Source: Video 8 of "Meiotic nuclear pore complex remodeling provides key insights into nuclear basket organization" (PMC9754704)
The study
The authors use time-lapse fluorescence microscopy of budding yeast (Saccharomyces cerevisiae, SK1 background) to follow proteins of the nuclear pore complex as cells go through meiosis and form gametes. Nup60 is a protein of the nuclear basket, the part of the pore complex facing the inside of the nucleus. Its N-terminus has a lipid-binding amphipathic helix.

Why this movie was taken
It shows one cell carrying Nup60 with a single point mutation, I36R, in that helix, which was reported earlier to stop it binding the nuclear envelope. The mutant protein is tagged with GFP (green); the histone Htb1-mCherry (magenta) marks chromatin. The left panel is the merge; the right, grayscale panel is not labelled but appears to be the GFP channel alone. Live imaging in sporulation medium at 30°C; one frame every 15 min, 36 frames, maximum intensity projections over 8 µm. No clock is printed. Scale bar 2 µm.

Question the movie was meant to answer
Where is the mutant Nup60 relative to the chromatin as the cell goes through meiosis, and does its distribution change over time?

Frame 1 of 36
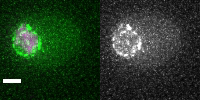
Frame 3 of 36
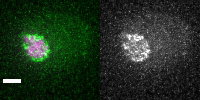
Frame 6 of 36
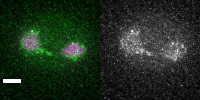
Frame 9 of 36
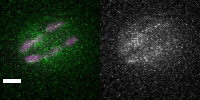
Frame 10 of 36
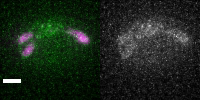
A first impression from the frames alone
Nup60-I36R holds the pore rim before the divisions but not after them, so the need for the helix depends on meiotic stage. Frames 1-4 show a clear clustered Nup60-I36R rim, so scaffold binding is enough in this stage. Once the rim weakens in frames 5-6 it does not rebuild as a whole in frames 7-8. After anaphase II the signal is with the gamete nuclei for well over an hour but mainly over chromatin. A protein simply unable to bind pores would never have had the first rim. The inference is that lipid binding matters most for reattachment after a programmed release, not for staying at an established pore.

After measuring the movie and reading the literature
Nup60 needs its lipid-binding helix to return
In one cell, a pore-basket protein unable to bind membrane sits at the nuclear edge before the meiotic divisions but, once released, does not rebuild its rim; the source paper already reports this as its own conclusion.

What is untested comes first. One cell per genotype was measured. The movies cannot tell whether the mutant fails to redock, fails to stay, or is lost: there is no rescue of membrane binding, no core-pore marker in the same cell and no control matched for protein level.

Nup60 is held at pores by a region that binds the scaffold and a helix that binds membrane. The reader saw that Nup60 with a disabled helix forms a rim before the divisions, loses it and does not rebuild it. In this one cell that is real. GFP is rim-like (GFP-histone correlation below 0.5) in 7/7 nucleus-frames before the divisions, 2/6 in the two meiosis I nuclei and 0/32 in gametes through frame 20; wild type gives 12/12, 8/8 and 32/49. The gamete contrast survives looser and tighter masks, and wild-type recovery survives thinning to 15-min intervals. The helix deletion repeats it (0/6, 1/32); the phosphomutant with an intact helix does not (8/8, 29/42).

The contrast is not absolute. The mutant's meiosis I nuclei are intermediate, with residual edge patches. Wild-type gametes are only moderately rim-like, and the wild-type rim weakens again in anaphase II. In the last hours a few edge clusters return in both mutants, though few nuclei reach wild-type values (3/40 and 8/40).

The meaning proposed, that the helix becomes necessary after programmed release, is the paper's own conclusion. The text says so, Fig. 7D is this cell, Fig. 7B plots 31 deletion-mutant cells against 35 wild type and Fig. 7H draws the model. Wild-type reattachment is timed in 58 and 53 cells. Cdc5 experiments on the deletion mutant support the stage dependence.

Two parts of the reader's wording are too strong. The helix does help Nup60 stay: the mutant rim is weaker before the divisions, and the paper gives this cell 1.32 at -45 min and 2.15 at -15 min, with wild type set to 1. And absence after the divisions is not complete. A further limit is protein loss: mutant levels fall and a reviewer maintained that this blocks a firm targeting claim. The remaining protein is misplaced while still abundant, so I rate loss as a contributor.

Verdict: confirmed in one cell, repeated in one more allele, interpretation right at its core, already reported and plotted. Nothing in the reader's claim remains new; the late clusters are a weak lead, partly visible in print.

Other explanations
1. Protein loss rather than targeting. For: mutant protein declines during the divisions (Fig. S6A-C; source blots); a reviewer held that this precludes a firm targeting claim. Against: remaining GFP is nuclear but misplaced, already in frames 5-8 when net GFP is still 52,600-57,300. On the source blots I see a roughly 38 kDa GFP-reactive band at 10 h in wild type and mutants alike, so late fragments are not excluded by me; the authors report none specific to the mutants. About 15% as main cause, more as a contributor.
2. Persistent weak retention: the mutant simply falls off earlier and more, with ongoing Cdc5 activity. Not separable here; about 10%.
3. Core pores absent from the rim. Meiosis I: core proteins stay peripheral in wild type (Fig. 1C,F, S1D-F) and mostly in ΔAH (Fig. S7F-I), though the authors saw transient core clusters in ΔAH meiosis I. Early gametes have few core pores, yet wild-type Nup60 is rim-like there. No core marker in I36R. Under 5%.
4. Frame interval or projection. Thinned wild type still recovers; the paper's single slices of this cell agree. Under 3%.
5. Wild type equally slow: refuted for meiosis I.

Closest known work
PMC9754704 (source, opened): same allele, same cell, same conclusion and model. Nothing in the reader's claim is left as new.
PMC8700311 (review, opened): Nup1 and Nup60 helices bind and bend membrane; losing both hardly affects growth unless Pom34 is missing; Nup153 membrane binding is needed for interphase but not mitotic pore assembly. Similar stage-dependent need, but not meiosis and not reattachment.
Mészáros 2015 (original I36R): cited by the source, not found by my search, not opened. PMC9071577 and PMC13384433: seen only as search openings, not opened.

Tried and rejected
Spot counts do not detect meiosis I rim loss (12.0 against 13.5), so they are not used for it. Rim/core depends on mask threshold (I36R meiosis I pair above 0.8: 1/6, 3/6, 5/6 at x0.8, x1.0, x1.2), so r is the main measure. Division frames are unreliable (merged masks). The phosphomutant is not cleanly undetached: its frame 10 r is 0.26, like wild type's 0.27; my earlier statement that it keeps its rim throughout meiosis I is narrowed to 'recovers or keeps it' (rim/core 1.01 then 1.32), in line with the paper's partial rescue (Fig. 6C). I36R milder than ΔAH in meiosis I: one cell each, not claimed.

